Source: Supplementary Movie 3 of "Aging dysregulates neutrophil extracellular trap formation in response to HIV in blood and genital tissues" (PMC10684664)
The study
The authors take neutrophils from the blood and genital tissues of women of different ages, expose them to HIV-like particles, and study how the cells sense the virus and release neutrophil extracellular traps (NETs, DNA fibres coated with antimicrobial proteins).

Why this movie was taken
It is part of the test of intracellular calcium in purified human blood neutrophils. Cells were loaded with Rhod-3 AM (red, reports cytosolic calcium) and given non-infectious GFP-labelled HIV virus-like particles (green). Single particles cannot be seen at this magnification; green shows only where many accumulate. The donor's age is not stated. Single panel, IncuCyte time-lapse, 10x objective, 37°C, colour over a grey image of the cells. The printed clock runs from 0 to 2 h, probably one frame every 5 min. Scale bar 200 µm.

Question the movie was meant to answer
Does the calcium signal in blood neutrophils change during exposure to HIV particles, and if so, when and in which cells?

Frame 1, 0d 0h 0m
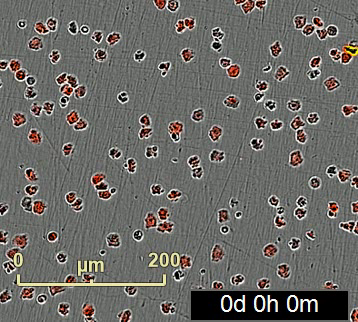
These are neutrophils from human blood, short-lived phagocytes that answer microbes by engulfing them, releasing granules, making oxidants or casting out NETs. Calcium links sensing to many of these responses: in other work, receptor engagement releases it from internal stores, and entry across the plasma membrane then sustains the rise. That rise supports granule release, oxidase activity and, in some NET pathways, PAD4, which citrullinates histones and helps loosen chromatin. The experiment asks whether HIV-like particles, which cannot start an infection, engage this signalling.

At clock zero the neutrophils have settled singly or in small clusters. Many have ruffled, angular outlines, suggesting that they are already adhering and partly primed by isolation or the surface; smaller, smooth, round cells are probably less spread or in poor condition. Rhod-3 is already uneven, strong in some cells and barely detectable in neighbours. Because its brightness also depends on dye loading and cell thickness, this does not prove different calcium levels; change within each cell will be more informative. GFP is evident only at one cell cluster, overlapping intense Rhod-3. This could be accumulated particles, or a dying cell or debris that fluoresces in both channels. Elsewhere, particle contact cannot be judged, and I see no clear NETs.

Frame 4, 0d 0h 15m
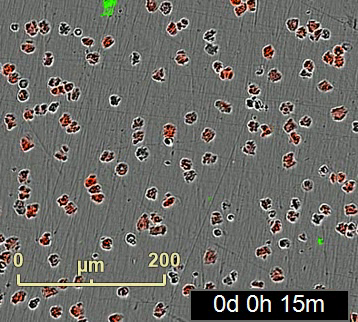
The neutrophils show no synchronous calcium rise in the first 15 minutes; most keep their own Rhod-3 level within frame-to-frame variation. They stay almost where they settled, yet their edges keep remodelling, so their actin is active without much migration. Two cells depart from this. At 10 minutes one adherent cell has rounded up and its Rhod-3 is about four times its earlier level, with a spot of GFP-channel signal; by 15 minutes it is still round but dim. A brief calcium surge with contraction would fit, as would membrane damage that let calcium in and then dye out; one bright time point cannot separate them. The second, an isolated cell, roughly doubles its Rhod-3 at 15 minutes without changing its area, so a calcium rise is likelier there than thickening.

The cell that looked GFP-positive at the start lost that signal by 10 minutes while staying Rhod-3-bright, so stable particle accumulation there now looks less likely than spillover from very bright dye, or material that left. GFP patches have appeared on bare surface, probably settled particle aggregates, but the neutrophils have not visibly engaged them. No NETs are evident.

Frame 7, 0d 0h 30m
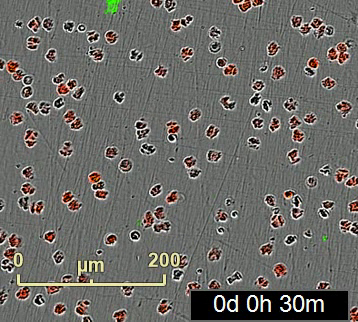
The neutrophils still respond one at a time: most hold a similar Rhod-3 level from 15 to 30 minutes, with no shared calcium wave. The isolated cell that brightened at 15 minutes is still bright at 20 and back at its earlier level by 25, with its area unchanged. Since it kept its dye, a reversible calcium rise lasting roughly ten minutes is the simplest reading. In one touching pair, an angular, moderately bright cell has rounded up by 20 minutes and is still round and intensely Rhod-3-bright at 30, while its partner stays dim. Sustained calcium entry is plausible, from activation or a failing membrane; rounding also thickens the cell and concentrates dye. A few of the brightest cells gain GFP-channel signal too, which could be spillover or particle uptake.

A small GFP patch overlaps a cell cluster at 20 minutes but lies beside it by 25, so those cells did not visibly retain it. The cells remain motile at their edges: one dim cell stretches into a dumbbell at 25 minutes and shortens by 30, showing that low Rhod-3 does not mean inactivity. No NETs are evident.

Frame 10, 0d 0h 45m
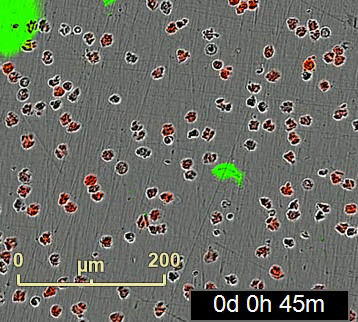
The neutrophils still show no shared calcium rise, but one cell shows that intense Rhod-3 can coexist with vigorous movement. Small, round and very bright beside dim neighbours at 30 minutes, it moves off, stretches out by 40 with a thinner signal, and by 45 is compact, ruffled and at least as bright as before, about one cell diameter away. The dip while stretched and the recovery on gathering fit a thinner, then thicker, dye layer over a signal that stays high. Working actin argues against a dying cell, so sustained calcium elevation or heavy dye loading is more likely. The bright cell of the touching pair stays rounded and intense throughout. An isolated round cell near the middle of the field behaves differently: its initially faint Rhod-3 creeps up, nearly doubling between 30 and 45 minutes.

Two large GFP masses arrive between 40 and 45 minutes, far too fast for cells to have gathered them; they are probably particle aggregates or fluorescent debris carried in by fluid. Signal overlap in a cell at one edge does not prove uptake, and nearby readable cells show no clear calcium response yet. A dim neutrophil also settles from suspension, blurred at 40 minutes and sharp by 45. No NETs are evident.

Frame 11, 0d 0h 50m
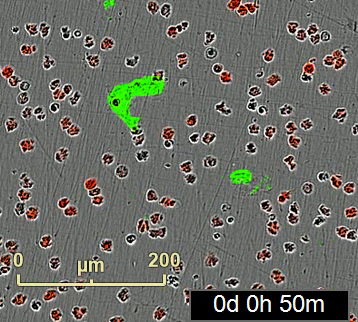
The neutrophils still show no shared calcium rise, and the GFP masses behave as drifting material that cells neither built nor held. The mass over one corner has left, and the cell that overlapped its edge now shows Rhod-3 without GFP, so that overlap was not lasting uptake. A curved mass, perhaps the same one settled and reshaped, now lies over a dim neutrophil and touches the ends of two nearby groups. The other large mass has shrunk and shed fragments onto bare surface, fitting a loose aggregate pulled by fluid.

The covered neutrophil has rounded but shows no obvious Rhod-3 rise, although intense GFP could hide a weak one. Cells beside the mass have not brightened either, so contact has not triggered a strong local response within this interval. Elsewhere, one compact, bright cell becomes lobed and dimmer; falling calcium or simple spreading would both fit. No NETs are evident.

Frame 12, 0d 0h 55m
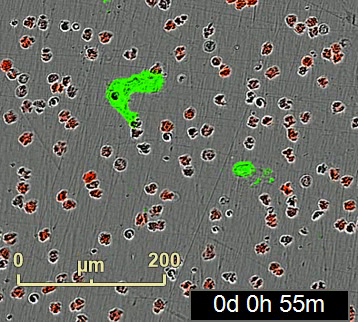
The neutrophils still show no shared calcium rise, even where particle contact is now stable. The curved GFP mass has kept its shape and its place relative to the cells, so it has probably settled onto the surface or stuck to them. The neutrophil within it stays round without visible Rhod-3, though the intense GFP could still mask a weak signal. The cells at its two ends keep roughly their earlier Rhod-3 levels while GFP overlaps them slightly more. They may be pushing into or beginning to engulf material, but simple overlap would look the same. The smaller mass shifts slightly with its fragments, so it is less firmly held.

Away from the masses, a dim, stretched neutrophil pulls in to a compact shape without obvious brightening, so contraction alone need not produce an intense Rhod-3 signal. One very bright round cell in a pair dims while staying compact, which fits falling calcium better than thinning by spreading, although dye loss remains possible. No NETs are evident.

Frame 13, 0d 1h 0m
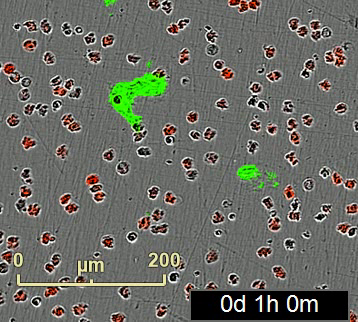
The neutrophils still switch Rhod-3 state one cell at a time, with no shared rise after an hour. The motile bright cell, now angular and about a cell diameter from the smaller mass's fragments, pulls in and brightens further. It has been bright since 30 minutes, before the mass arrived, so this step is not its first response. The already bright member of a pair beyond the curved mass also brightens as it becomes more compact. Both fit calcium entry with contraction, though a thicker cell also holds more dye in the light path. In contrast, the round cell of the touching pair, intense since 20 minutes, falls below its level before the rise without spreading. Calcium may have fallen, but its failure to flatten again and such a low signal also fit dye escaping through a failing membrane.

The curved mass keeps its position relative to the cells, so it now looks firmly settled. At its lower end, GFP overlaps more of the touching neutrophil, through engulfment, adhesion or simply lying over it. The cell at the other end shows no more Rhod-3 than before, and the covered cell stays round and dark. Brightening away from visible contact therefore does not track the large aggregates, although dispersed particles cannot be seen. No NETs are evident.

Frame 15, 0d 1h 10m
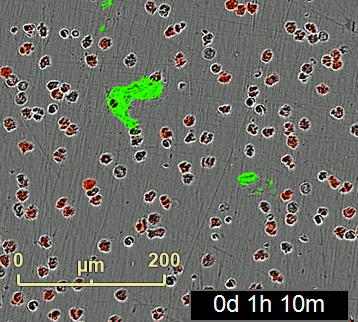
The neutrophils still regulate Rhod-3 cell by cell, and a high signal may persist or fade. The motile cell near the smaller mass's fragments peaks at 60 to 65 minutes, then eases back by 70 to roughly its level at 55, still intense: a further rise on top of an already high signal. The bright pair member beyond the curved mass has lost its small rise of 60 minutes by 65 and holds that level at 70 while its outline roughens, so the shape change there costs little signal. A weakly labelled neutrophil between the two masses spreads, then contracts about half a cell diameter away without marked brightening, again showing cytoskeletal activity without a strong signal.

The curved mass holds its place, but GFP coverage of the cell at its lower end does not progress and may recede slightly, weakening the case for ongoing engulfment there. GFP and Rhod-3 overlap in the upper-end cell, which could be uptake or material lying over it; its Rhod-3 does not clearly rise. The smaller mass's fragments thin out without visible capture by cells. No NETs are evident.

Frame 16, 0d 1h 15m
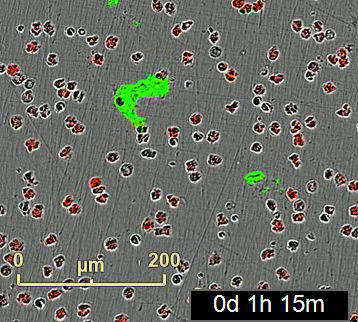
The neutrophils keep remodelling their shape without a shared calcium rise. Near the curved mass, a compact, moderately labelled cell extends a forked protrusion and a dim cell below the mass elongates, neither brightening clearly. In contrast, the angular, intense member of a nearby pair becomes rounder but stays about as bright, so rounding here adds little to its Rhod-3. Far from both masses, a cell that had been brighter from 60 to 70 minutes loses more than half of its Rhod-3 by 75 as it becomes rounder and paler; falling calcium or dye loss would fit, and rounding clearly need not raise the signal. The bright cells in the left-hand cluster and beside the smaller mass's fragments stay intense, consistent with sustained calcium elevation or heavy dye loading. All the cells shift together because the field moved; this is not migration.

The curved mass stays fixed relative to the cells. At its upper end, GFP recedes from the touching neutrophil, leaving dark lobes and weak Rhod-3 on its far side, which weakens the case for uptake there. The lower-end cell keeps a little overlap without progressive engulfment, and the covered cell remains round and dark. Long contact with dense material has still not produced an obvious local response. No NETs are evident.

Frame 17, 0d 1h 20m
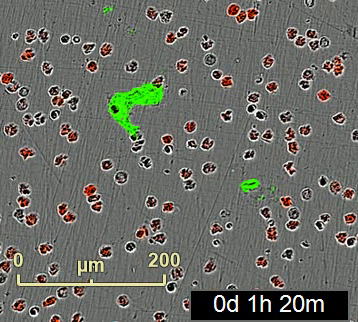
The neutrophils still change Rhod-3 one cell at a time, and the clearest new rise is again away from visible particles. An isolated, angular cell, more than 100 µm from visible GFP, becomes fuller and about twice as bright within five minutes. Calcium entry with contraction is plausible, though greater thickness would also raise the signal. A second cell rises more gently: on the outer side of the curved mass and about 50 µm from it, a neutrophil that was faint for the first hour has roughly doubled its Rhod-3 since 65 minutes while drawing in its outline.

Two dim cells near the curved mass undo their recent stretching: the forked cell draws in its arms and the elongated one gathers into a compact, lobed shape. Neither brightens clearly, so these reversible actin-driven changes need no strong Rhod-3 rise.

The neutrophil at the mass's upper end shifts about half a cell diameter outward and tapers away from it, exposing moderate Rhod-3. It has probably crawled partly clear, so its signal may have been masked rather than newly raised, and lasting engulfment looks less likely. The lower-end cell keeps slight overlap, and the covered cell stays dark. No NETs are evident.

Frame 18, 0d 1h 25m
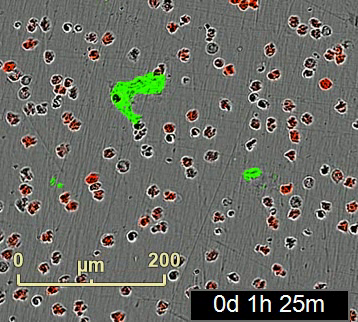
The neutrophils still show no shared calcium rise, but the isolated cell that brightened at 80 minutes is as intense at 85 and rounder, so its change is more than a one-frame flash. Sustained calcium entry would fit, though rounding also keeps the dye path thick. The bright cells beside the smaller mass's fragments and in the left-hand cluster hold their signal too.

Movement again proceeds without strong Rhod-3: a dim cell between the two masses stretches into a narrow dumbbell, while a lobed one nearby rounds up and shifts about half a cell diameter, neither brightening clearly.

At the curved mass, the upper-end neutrophil extends a small lobe away from the material with its base still touching, and its Rhod-3 does not rise. GFP overlap on the lower-end cell recedes, further weakening the case for engulfment, and the covered cell stays round and dark. New GFP fragments appear on bare surface near the left-hand cluster, probably drifted in, without visible capture. No NETs are evident.

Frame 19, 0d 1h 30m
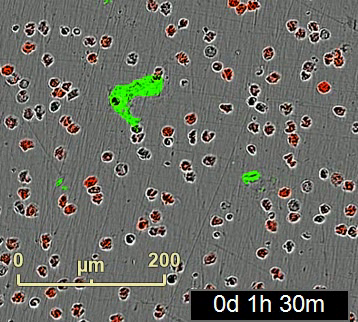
The neutrophils still show no shared calcium rise, but several keep reversing shape within five minutes. The narrow dumbbell cell between the two masses pulls back into a smooth, compact oval, while a small round neighbour nearer the curved mass stretches into a dumbbell of its own. Neither gains obvious Rhod-3, so this actin remodelling again needs no strong signal. The isolated cell that brightened at 80 minutes remains round and intense, making a sustained calcium rise, or a persistently thick, dye-rich cell, more likely than a flash.

At the curved mass, the upper-end neutrophil draws in its lobe and keeps its base on the material without clear brightening. GFP overlap returns over the lower-end cell, so its recession at 85 minutes was not a clean release; this coming and going suggests edge contact better than progressive engulfment. The covered cell stays dark. Loose GFP fragments shift toward the left-hand cluster, probably by drift, without visible capture. No NETs are evident.

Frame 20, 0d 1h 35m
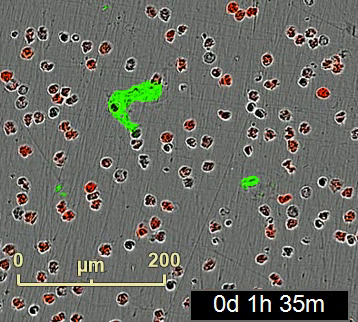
The neutrophils still show no shared calcium rise, but a long-bright cell again shows that strong Rhod-3 need not mean a dying, rounded cell. The neutrophil beside the smaller mass's fragments, bright ever since it crawled there from 30 minutes on, stretches from round to bent and two-lobed and stays intense. Working actin argues against membrane failure, and the signal outlasting the round shape makes thickness alone a poorer explanation. Sustained calcium elevation is plausible, though heavy dye loading would also fit. The isolated cell that brightened at 80 minutes stays intense and compact.

Weakly labelled cells also keep reversing shape: the new dumbbell near the curved mass gathers into a compact form, while a lobed cell below the mass elongates, neither clearly brightening. The mass's upper-end cell keeps its contact, the lower-end cell retains faint GFP overlap without obvious Rhod-3, and the covered cell stays dark. GFP fragments near the left-hand cluster hold their place relative to the cells, so they have probably settled, still uncaptured. No NETs are evident.

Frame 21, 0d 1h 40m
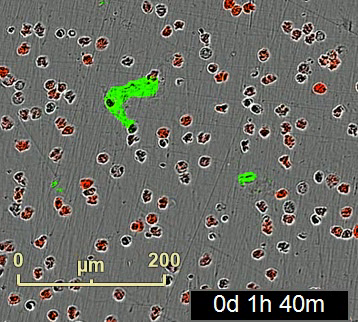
The neutrophils still show no shared calcium rise, and the long-bright cell beside the smaller mass's fragments completes another reversible shape change. Bent and two-lobed at 95 minutes, it has gathered into a compact, round cell by 100 and remains intense. Its signal has now persisted through stretching and retraction, so active contraction with sustained calcium elevation remains plausible, as does heavy dye loading. The isolated cell that brightened at 80 minutes also stays intense, and the brightest left-hand cluster cell becomes more angular without obvious dimming.

Weakly labelled cells move too: just beyond the curved mass's lower-end cell, its neighbour pushes a protrusion away from the mass, while the elongated cell below shortens, neither clearly brightening. The upper-end cell keeps its base on the mass, with a small overlap of GFP and Rhod-3 that does not establish uptake. The lower-end cell's GFP overlap does not clearly advance, and the covered cell stays dark. No NETs are evident.

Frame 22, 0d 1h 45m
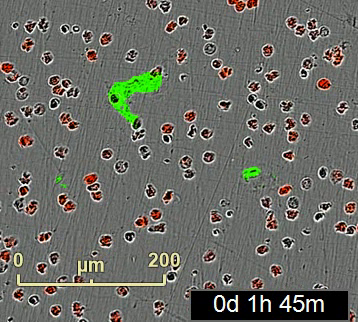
The neutrophils still show no shared calcium rise, and their reversible shape changes remain separate from Rhod-3 level. The neighbour of the curved mass's lower-end cell, which had pushed out a protrusion, now stretches into a longer, two-lobed form. Between the two masses, one dim cell elongates while another, previously dumbbell-shaped, draws in to a compact, bent form. None clearly brightens. By contrast, the compact cell on the outer side of the curved mass, which began to brighten after 65 minutes, continues its slow climb without much change in outline.

The long-bright cell beside the smaller mass's fragments elongates again yet stays intense, and the isolated cell that brightened at 80 minutes holds its signal too. Sustained high calcium or heavy dye loading still fits both.

At the curved mass, the lower-end cell changes most: it stretches into a smooth oval against the blunt tip, with faint GFP over part of it. Firmer adhesion, early swelling or an attempt to engulf the tip would all fit, but GFP does not advance further and Rhod-3 does not rise. The upper-end cell keeps edge contact, and the covered cell stays dark. The uniform shift of cells and masses is field movement, not migration. No NETs are evident.

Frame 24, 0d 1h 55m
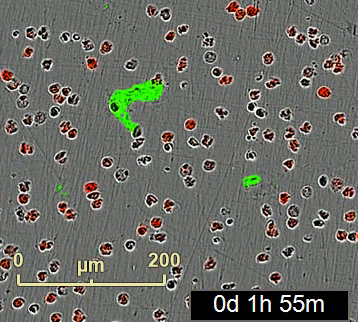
The neutrophils still show no shared calcium rise near two hours, but two slowly brightening cells climb further. Between the curved mass and the smaller one, the round neutrophil whose Rhod-3 has crept up since about 30 minutes gains nearly half as much again from 105 to 115 minutes, with little change in area or outline. The cell on the outer side of the curved mass rises similarly. Thickening alone therefore explains these late steps poorly; calcium that accumulates over an hour or more fits, as would slow dye uptake or unmasking. Both lie about 50 µm from the visible GFP, so their trigger is unknown.

The long-bright cell beside the smaller mass's fragments gathers again from elongated to round and stays strongly labelled; the isolated cell that brightened at 80 minutes also persists. In contrast, the dim cell below the curved mass shortens, then stretches along a new axis without brightening, again separating actin remodelling from strong Rhod-3.

At the mass, the upper-end cell becomes more lobed while keeping its base in contact, the lower-end cell remains a smooth oval at the tip without progressive engulfment, and the covered cell stays dark. No NETs are evident.

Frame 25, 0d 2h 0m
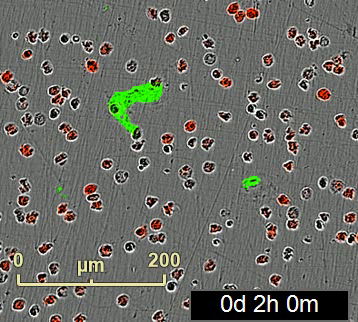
The neutrophils end the two hours with no shared calcium rise, while the two slow risers near the curved mass are at their brightest. The round cell between the masses holds its level of 115 minutes, and the one on the mass's outer side edges up again; both began the movie faint and now carry several times their early Rhod-3. Such a gradual, maintained climb is unlike a receptor-driven spike and may reflect slowly failing calcium control, late activation or changing dye handling. The isolated cell bright since 80 minutes also persists, and the one beside the smaller mass becomes angular again without losing its signal.

Weakly labelled cells keep remodelling: the one below the curved mass gathers into a compact, lobed form without brightening. The mass's upper-end cell draws its lobes back onto the material, yet shows no Rhod-3 gain or clear uptake; the covered cell stays dark.

Across the movie, then, strong Rhod-3 rises are scattered in time and in individual cells, without tracking visible particle aggregates. Unseen particles could still have contributed, and without an untreated control here, spontaneous or adhesion-driven signalling remains possible. No NETs are evident.

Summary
Neutrophils use cytosolic calcium to link sensing to granule release, oxidant production and, in some pathways, NET formation. Here they signalled individually. Rhod-3 was already evident in roughly half of the cells at 0 min, and no population-wide rise followed: among about 70 cells that could be followed, the typical level stayed flat, five ended clearly brighter and six clearly dimmer. The changes took several forms. One isolated cell was bright only at 15 and 20 min and returned to its earlier level. Two cells brightened strongly (at 10 min, and from 20 to 55 min), then fell below their starting level and stayed round. One was bright from its first appearance at 30 min and stayed so to 120 min while it crawled, stretched and gathered. One doubled abruptly at 80 min and held. Two faint cells climbed slowly, from about 30 and 65 min, to their highest levels at 115 to 120 min.

Most cells stayed near where they settled but kept remodelling their edges, often without strong Rhod-3. Large GFP masses, probably particle aggregates, drifted in at 40–45 min. A curved mass lay over or against neutrophils from 50 min; its neighbours kept edge contact without clear engulfment or calcium rise, and the cell within it stayed dark, perhaps masked by GFP. Its visible GFP area shrank by about a quarter from 60 to 120 min, through dispersal, bleaching or unseen uptake. No NETs were evident, but no DNA dye is listed, so they could be missed.

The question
The movie answers this partly. Calcium signal probably rises in a minority of neutrophils, at scattered times, without a shared change after time zero. The best examples are the reversible transient at 15–20 min, the isolated cell from 80 min and the two slow risers. Brightening does not track visible aggregates: the 80 min cell is more than 100 µm from any, the slow risers about 50 µm away, and the motile bright cell was bright before a mass arrived near it. A shared rise should have been visible if it were large: in the paper's oxidant movie of blood neutrophils, with a different probe, most cells brighten together.

The authors describe this movie as a rapid calcium increase. The frames do not show its onset. Receptor-driven rises in neutrophils begin with store release and are prolonged by entry across the plasma membrane [PMC2911415], so an early response could already be under way at the first frame, or fall between five-minute frames. Whether HIV-like particles cause any rise cannot be judged: single particles are invisible, the delay before time zero is unknown, and no untreated control is shown. Cell thickness and dye loading also affect Rhod-3.

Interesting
First, strong Rhod-3 and shape change look separable: dim cells stretch and retract, and the motile cell stays bright for 90 minutes while doing the same, dipping only when fully stretched. Actin remodelling may need only low or very brief calcium rises. I am fairly confident of the pattern, not the mechanism. Fast ratiometric calcium imaging with an actin reporter, with and without calcium chelation, would test it.

Second, the time course may separate signalling from damage. The two cells whose bright episodes ended below baseline never visibly spread again, which suggests that calcium entered through a failing membrane and dye then leaked out, whereas the 15–20 min cell kept its dye. Confidence is moderate. A membrane-impermeant DNA dye alongside Rhod-3 would distinguish them and would also reveal NETs.

Third, neutrophils do not visibly gather around the curved mass over 70 minutes, although in other work they swarm to targets too large for one cell to engulf [PMC9576560]. The mass may lack opsonins or attractant signals, or the cells may migrate poorly on this surface. Confidence is moderate. Opsonised and plain aggregates could be compared, with an added chemoattractant as a motility control.

